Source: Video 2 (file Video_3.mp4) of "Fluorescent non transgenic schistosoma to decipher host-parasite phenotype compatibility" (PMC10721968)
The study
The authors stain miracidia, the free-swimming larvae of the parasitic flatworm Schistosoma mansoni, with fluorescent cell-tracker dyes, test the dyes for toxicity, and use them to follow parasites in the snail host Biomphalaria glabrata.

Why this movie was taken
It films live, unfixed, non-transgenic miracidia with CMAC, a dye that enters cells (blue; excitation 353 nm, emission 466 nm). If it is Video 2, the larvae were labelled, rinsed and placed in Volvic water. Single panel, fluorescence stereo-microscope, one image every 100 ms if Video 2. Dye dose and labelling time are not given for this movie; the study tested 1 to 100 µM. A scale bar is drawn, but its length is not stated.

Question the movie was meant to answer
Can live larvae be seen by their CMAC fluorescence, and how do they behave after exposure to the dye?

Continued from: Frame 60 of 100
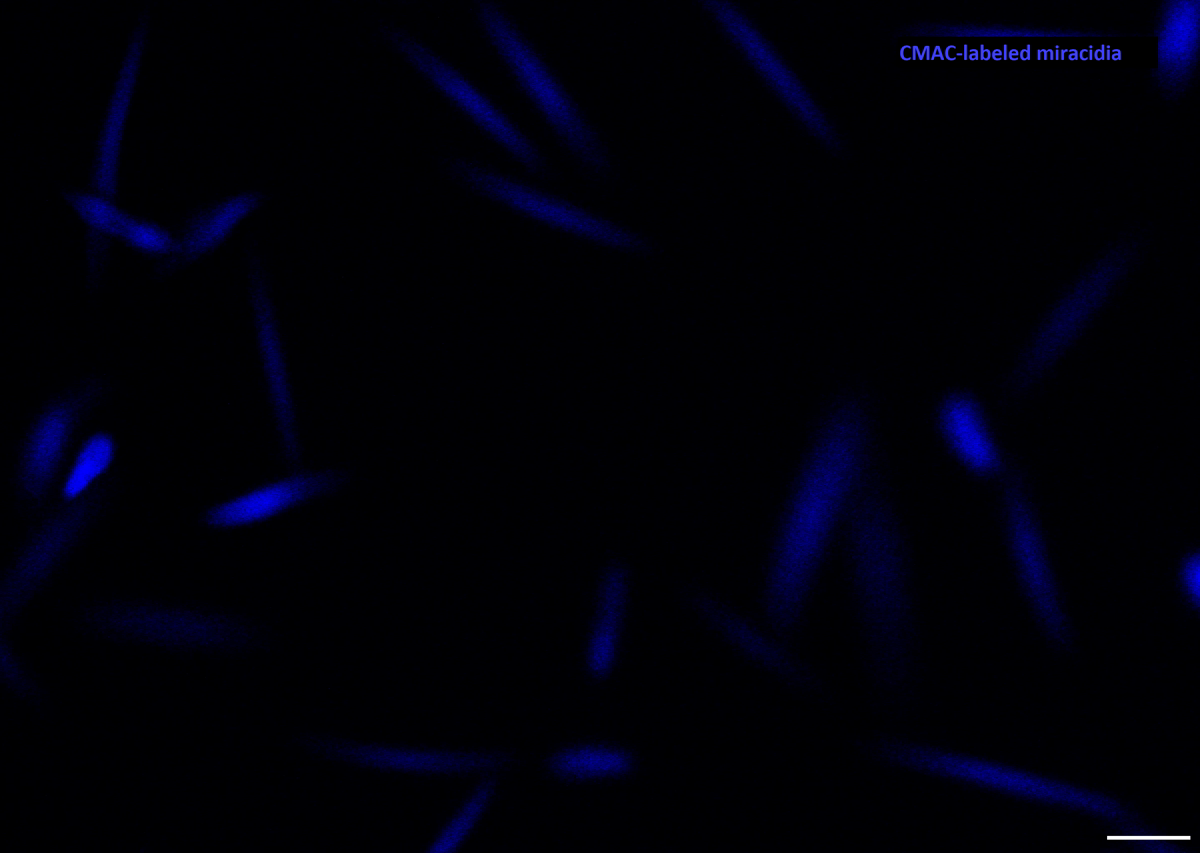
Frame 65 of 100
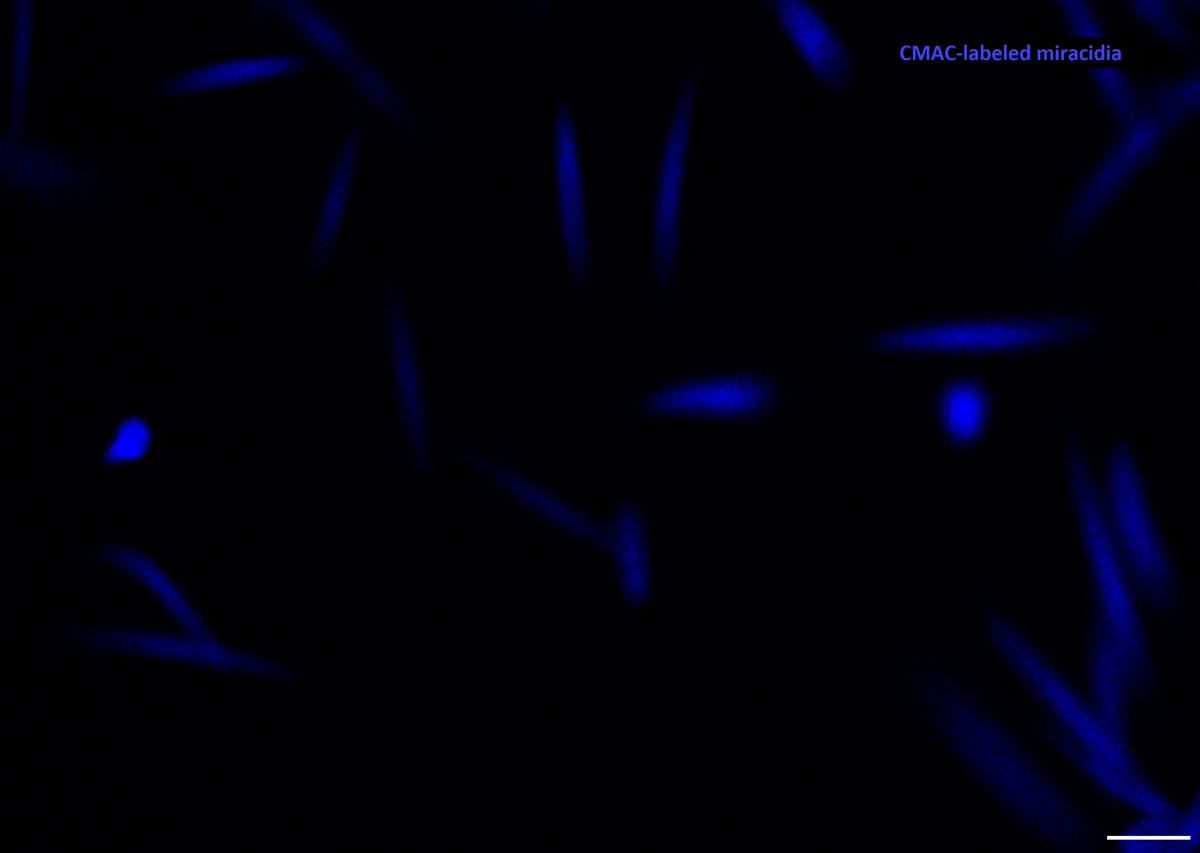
Ciliary drive rises and falls independently among these CMAC-loaded miracidia. The larva that left the bright knot, if tracked correctly, crosses most of the field while its streak lengthens, reaching about two body lengths per frame; another following a similar course shortens as it slows. Such opposite changes argue against a shared current. A third, entering near the upper right, curves smoothly at roughly one body length per frame, so turning does not always require near-arrest.

The pivoting larva turns on in the same direction until upright, then becomes round and brighter within about one frame while staying nearly in place. It shortens by about a third and widens by about a third, and its total fluorescence hardly changes. A rigid body tilting end-on should not widen, so renewed body-wall contraction is the better fit, though blur in depth could add some width. The rounding is repeatable as well as reversible, which argues against progressive collapse.

Beside the left edge, the pear-shaped larva creeps steadily with its broad end leading as its tail shortens and its front swells. Muscles are probably shifting body volume forward, though cilia may still power the slow advance. The slender lower-middle larva tilts, advances less than a body length and stalls.

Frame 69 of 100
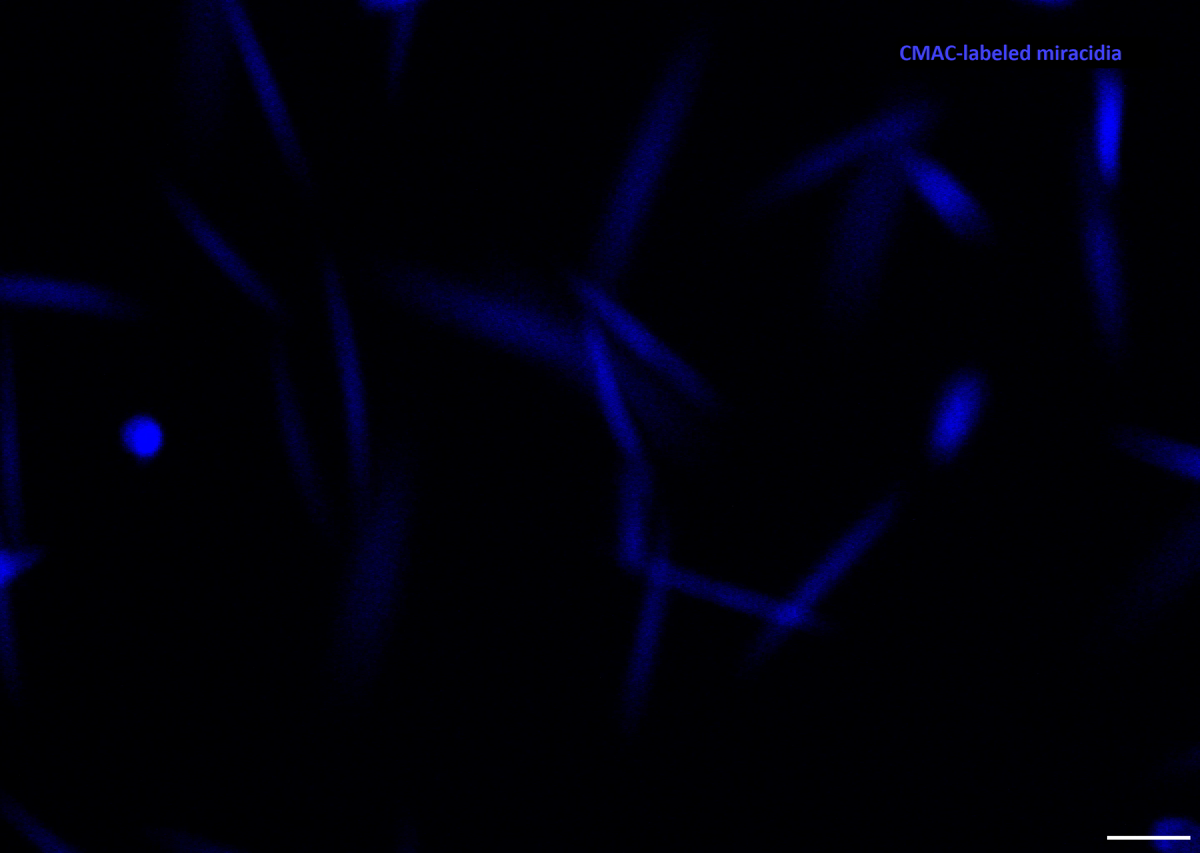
The slow CMAC-loaded miracidia are reversing each other's postures. The left-hand larva draws in its remaining tail and becomes a compact sphere while moving only about a third of its diameter. The tail shrank stepwise beforehand, which favours body-wall contraction, though an end-on tilt could still contribute. The opposite larva, round at the start, promptly becomes oval and turns about 20° onward in its usual direction, yet stays almost in place. Its second rounding was therefore brief, about three frames against more than ten for the first, and its dimming as it lengthens fits tissue spreading across the line of sight better than loss of dye.

A mid-field larva slows, curves upward, then becomes broad and faint as it speeds away; it is probably leaving the focal plane, supporting turns in three dimensions. Near the right edge, a bright larva follows a smooth arc, while the lower-middle one creeps about half a body length after its stall. The lower-right tangle largely disperses, giving no sign of lasting aggregation. One repeated exposure means the apparent shared halt is not behaviour.

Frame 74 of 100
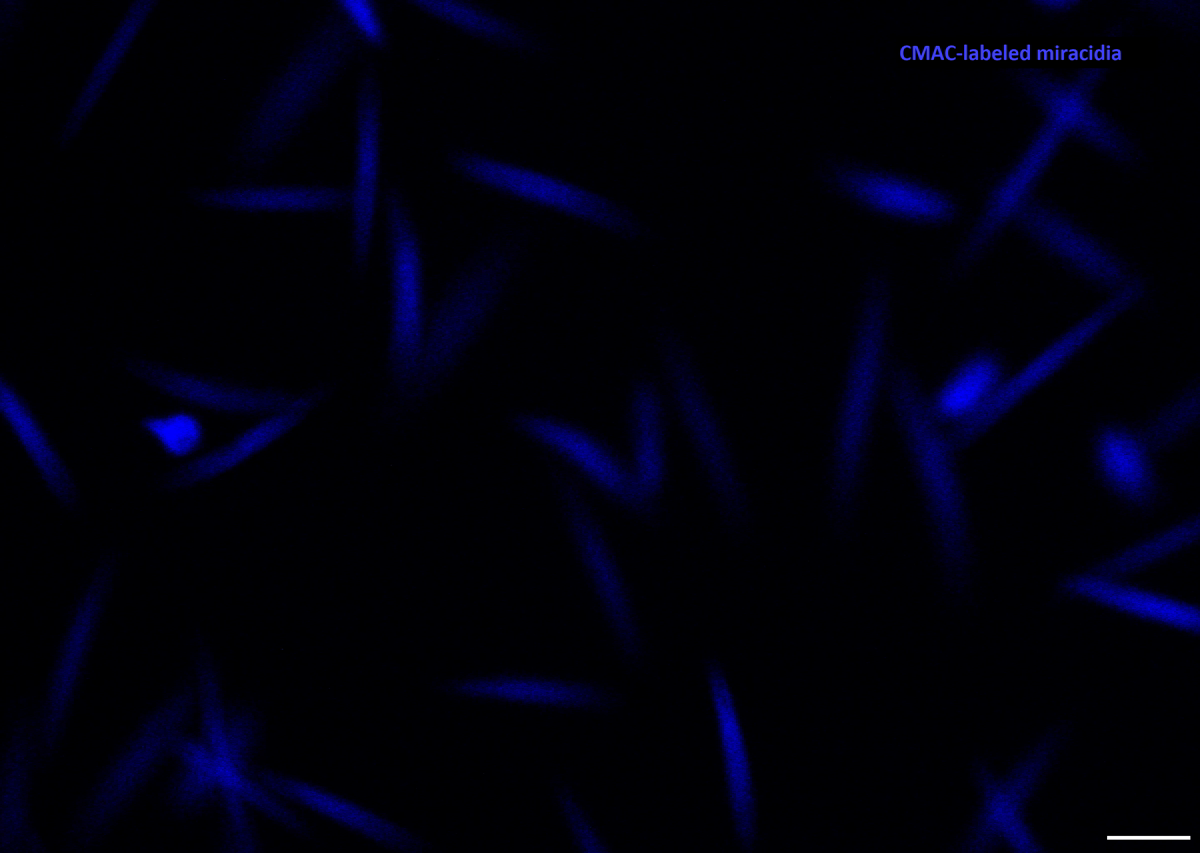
Body shape and ciliary drive keep changing reversibly in the slow CMAC-loaded miracidia. The left-hand larva stays nearly spherical for a few frames, then pushes out a narrow tail while the rest of its body keeps about the same width. It moves about one body diameter with its broad end leading and the tail behind, as before. A local tail fits body-wall muscles reshaping the larva better than a simple end-on tilt.

The pivoting larva leans a further 25° or so, barely advances, then shortens and brightens slightly, probably through renewed contraction or tilting.

Between these extremes, two right-side larvae pass very close on opposite headings, then both continue. The descending one slows smoothly from about 0.8 to 0.5 body lengths per frame. The ascending one bends left, becomes shortest and brightest mid-turn, and its streak then lengthens, as expected if cilia throttle back and recover. Neither adhesion nor mutual attraction is evident, and the new crowding at lower left could be crossing tracks.

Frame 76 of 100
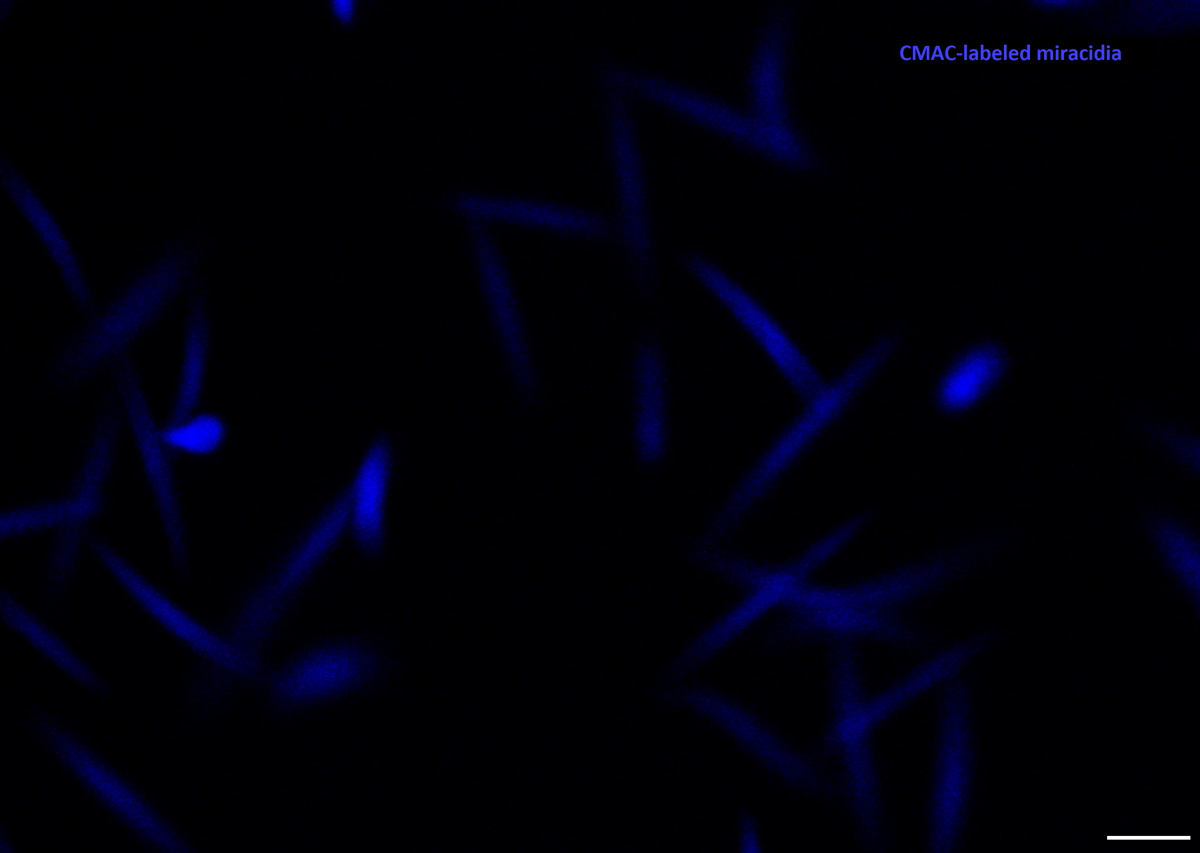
The CMAC-loaded miracidia adjust swimming speed in both directions within a few frames. The descending larva that had slowed near the right edge now lengthens its streak and moves faster, from about 0.5 to at least 0.7 body lengths per frame before the field edge cuts it off, so its slowing was temporary. Left of mid-field, another descending swimmer does the opposite: its streak shortens and brightens as its cilia probably beat less strongly, concentrating the same dye over a shorter path. Near the top, one larva, if tracked correctly, curves through roughly 60° while holding about one body length per frame, so it steers without an obvious slowdown.

The left-hand larva keeps its broad end leading and advances about half a body width. Its tail merges into a smoother pear shape and swings around behind it, as if body-wall muscles are still redistributing volume. The pivoting larva holds its tilt almost motionless. The lower-left tangle opens within one frame, supporting crossing tracks rather than aggregation.

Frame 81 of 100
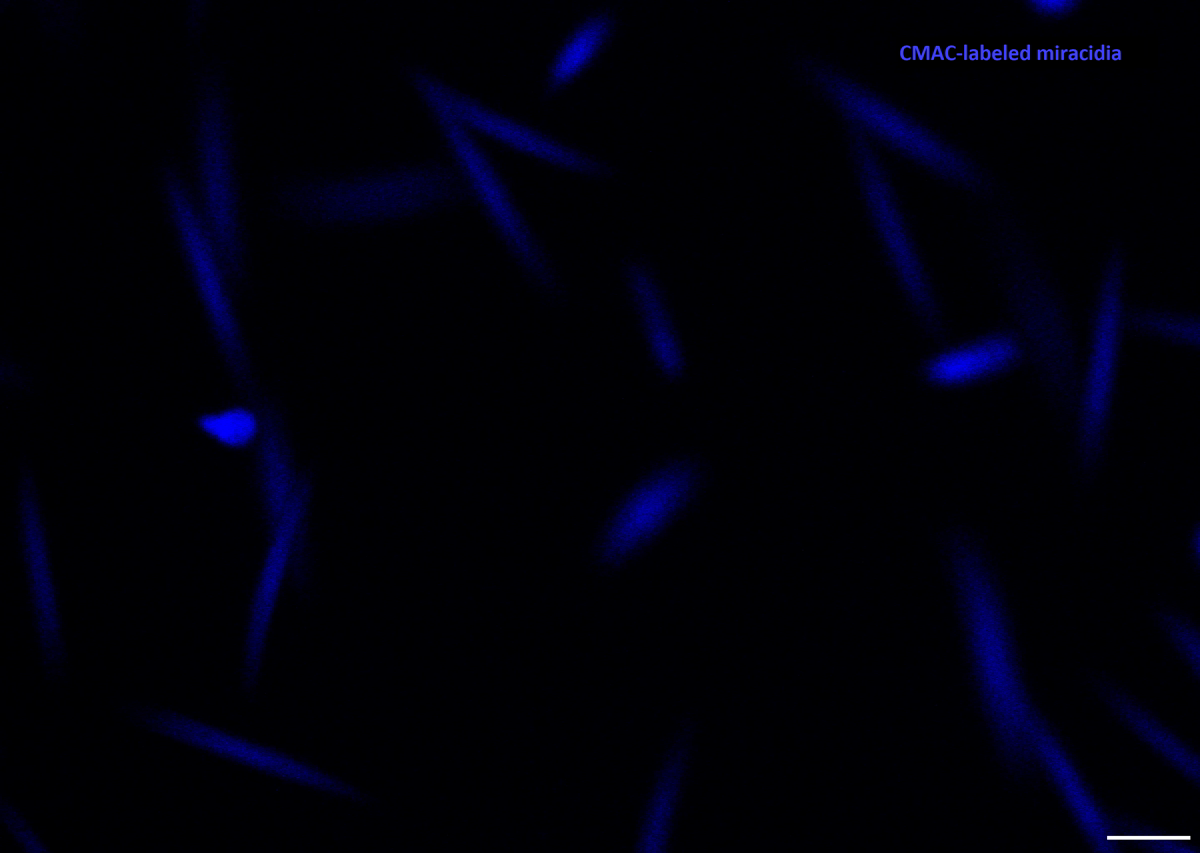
The CMAC-loaded miracidia keep raising and lowering ciliary drive, and braking does not require a turn. One larva climbs from left of centre to the top on a nearly straight path, slowing from roughly 1.3 to 0.8 body lengths per frame as its streak shortens and brightens. The descending swimmer that had slowed left of mid-field now probably lengthens its streak again, so that slowing was also temporary. A broad, soft oval nearby turns upward through about 40° with its body following its heading, slowing only slightly. Uneven ciliary drive or a muscular bend could steer it, though a swing of this size also fits one half of a weaving, helical course like that of the earlier climber.

The left-hand larva almost withdraws its tail, then extends it again within about three frames while creeping forward broad end first, strengthening the case for body-wall muscle action. The pivoting larva lengthens and turns about 30° onward in place. The slender mid-field larva is the one that stalled earlier in the lower middle: it creeps upward at about 0.2 body lengths per frame, still thin, and stays dim. Motion blur therefore cannot explain all dimness; depth, its stretched shape or dye load may contribute.

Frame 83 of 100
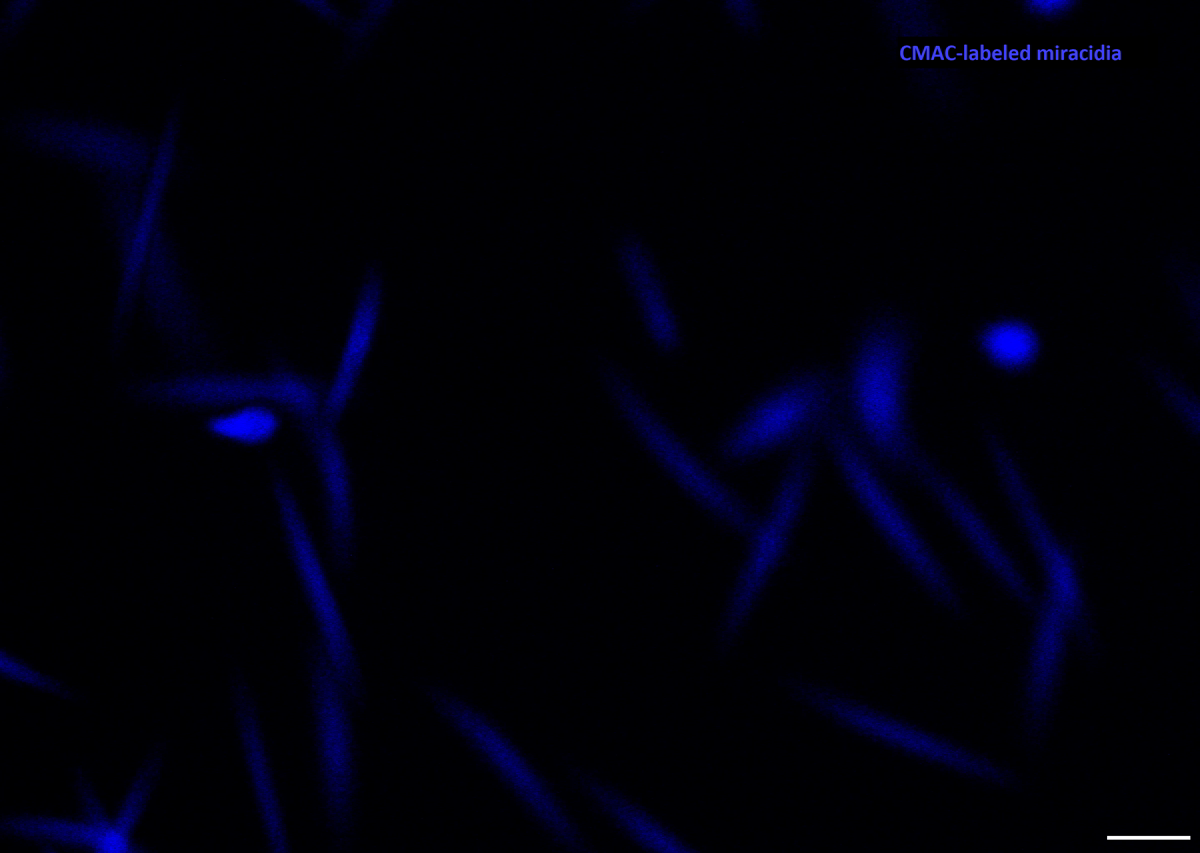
The pivoting CMAC-loaded miracidium rounds up a third time, again without collapsing. Over two frames it goes from a tilted oval to a compact, brighter disc. Its trailing end moves forward more than its leading end, so the body shortens while its centre advances about half a body length. It also widens by well over a third while its total fluorescence barely changes, which favours body-wall contraction over tilting end-on, though depth blur leaves some doubt.

The left-hand larva does the opposite, lengthening and slimming slightly as its broad end creeps forward faster than its tail follows, as if muscles are extending the front.

A broad swimmer on the right, if tracked correctly, slows while bending its path upward, and its streak shortens by over a third. The soft mid-field oval instead keeps about 0.7 body lengths per frame while bending gently back the other way, so turning carries no fixed speed cost and its upward swing was not a lasting change of course. The hook above the left-hand larva is probably two larvae crossing, since they approached separately; neither visibly displaces it.

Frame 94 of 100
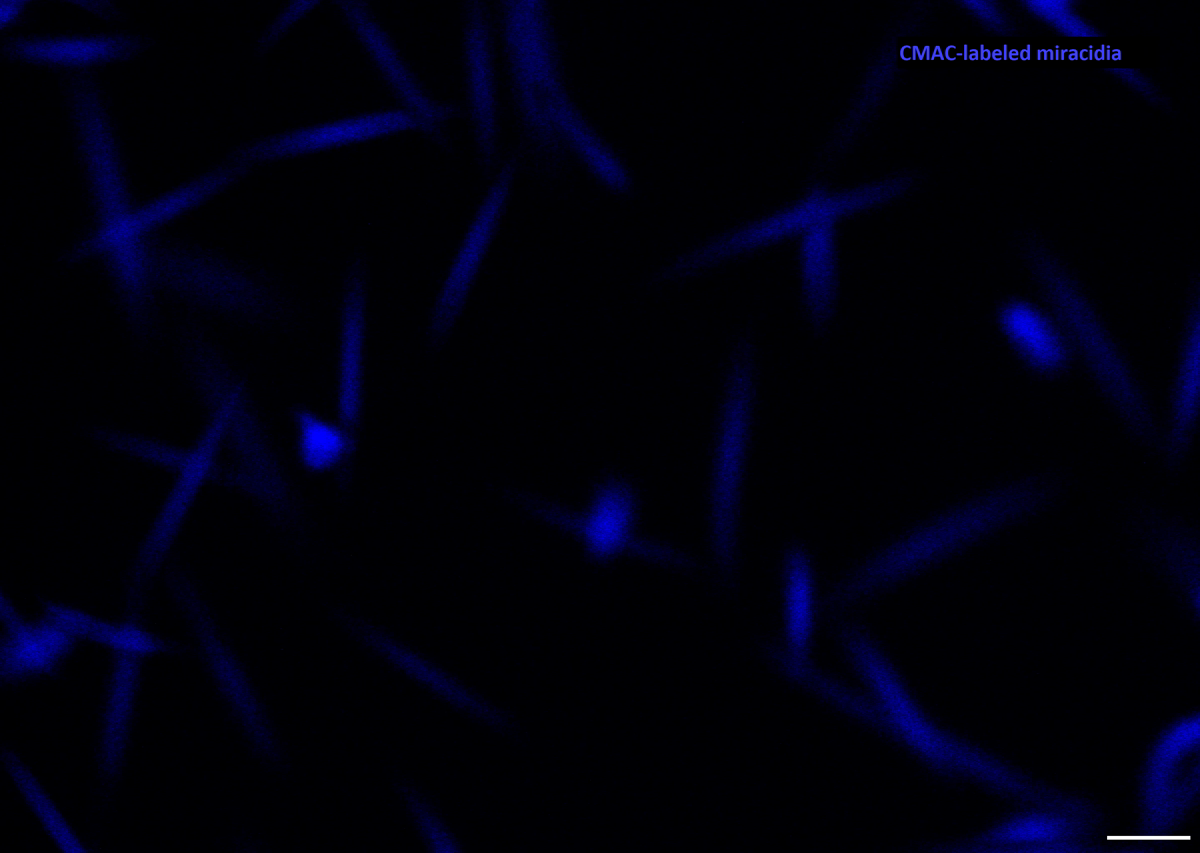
The slow CMAC-loaded miracidia keep reshaping and steering. The left-hand larva narrows its tail, draws it in, extends it again toward a new angle, then shortens it. Meanwhile it creeps a little over one body length, broad end first, and swings its axis by roughly 40°. Repeated body-wall contractions could account for this; they may help it turn, though cilia could still drive the advance.

The pivoting larva's third rounding also reverses: it lengthens into an oval and then leans about 25° further, almost in place. A swimmer overlapped it as it began to lengthen, so contact could have contributed, but their depths are unresolved.

Intermediate swimmers hold steadier drive. One climbs into mid-field on a gentle curve at about 0.7 body lengths per frame. Another, if tracked correctly, descends on the left and slows briefly while steepening its course. At the lower right edge, a strongly arched streak probably records a tight turn within one exposure.

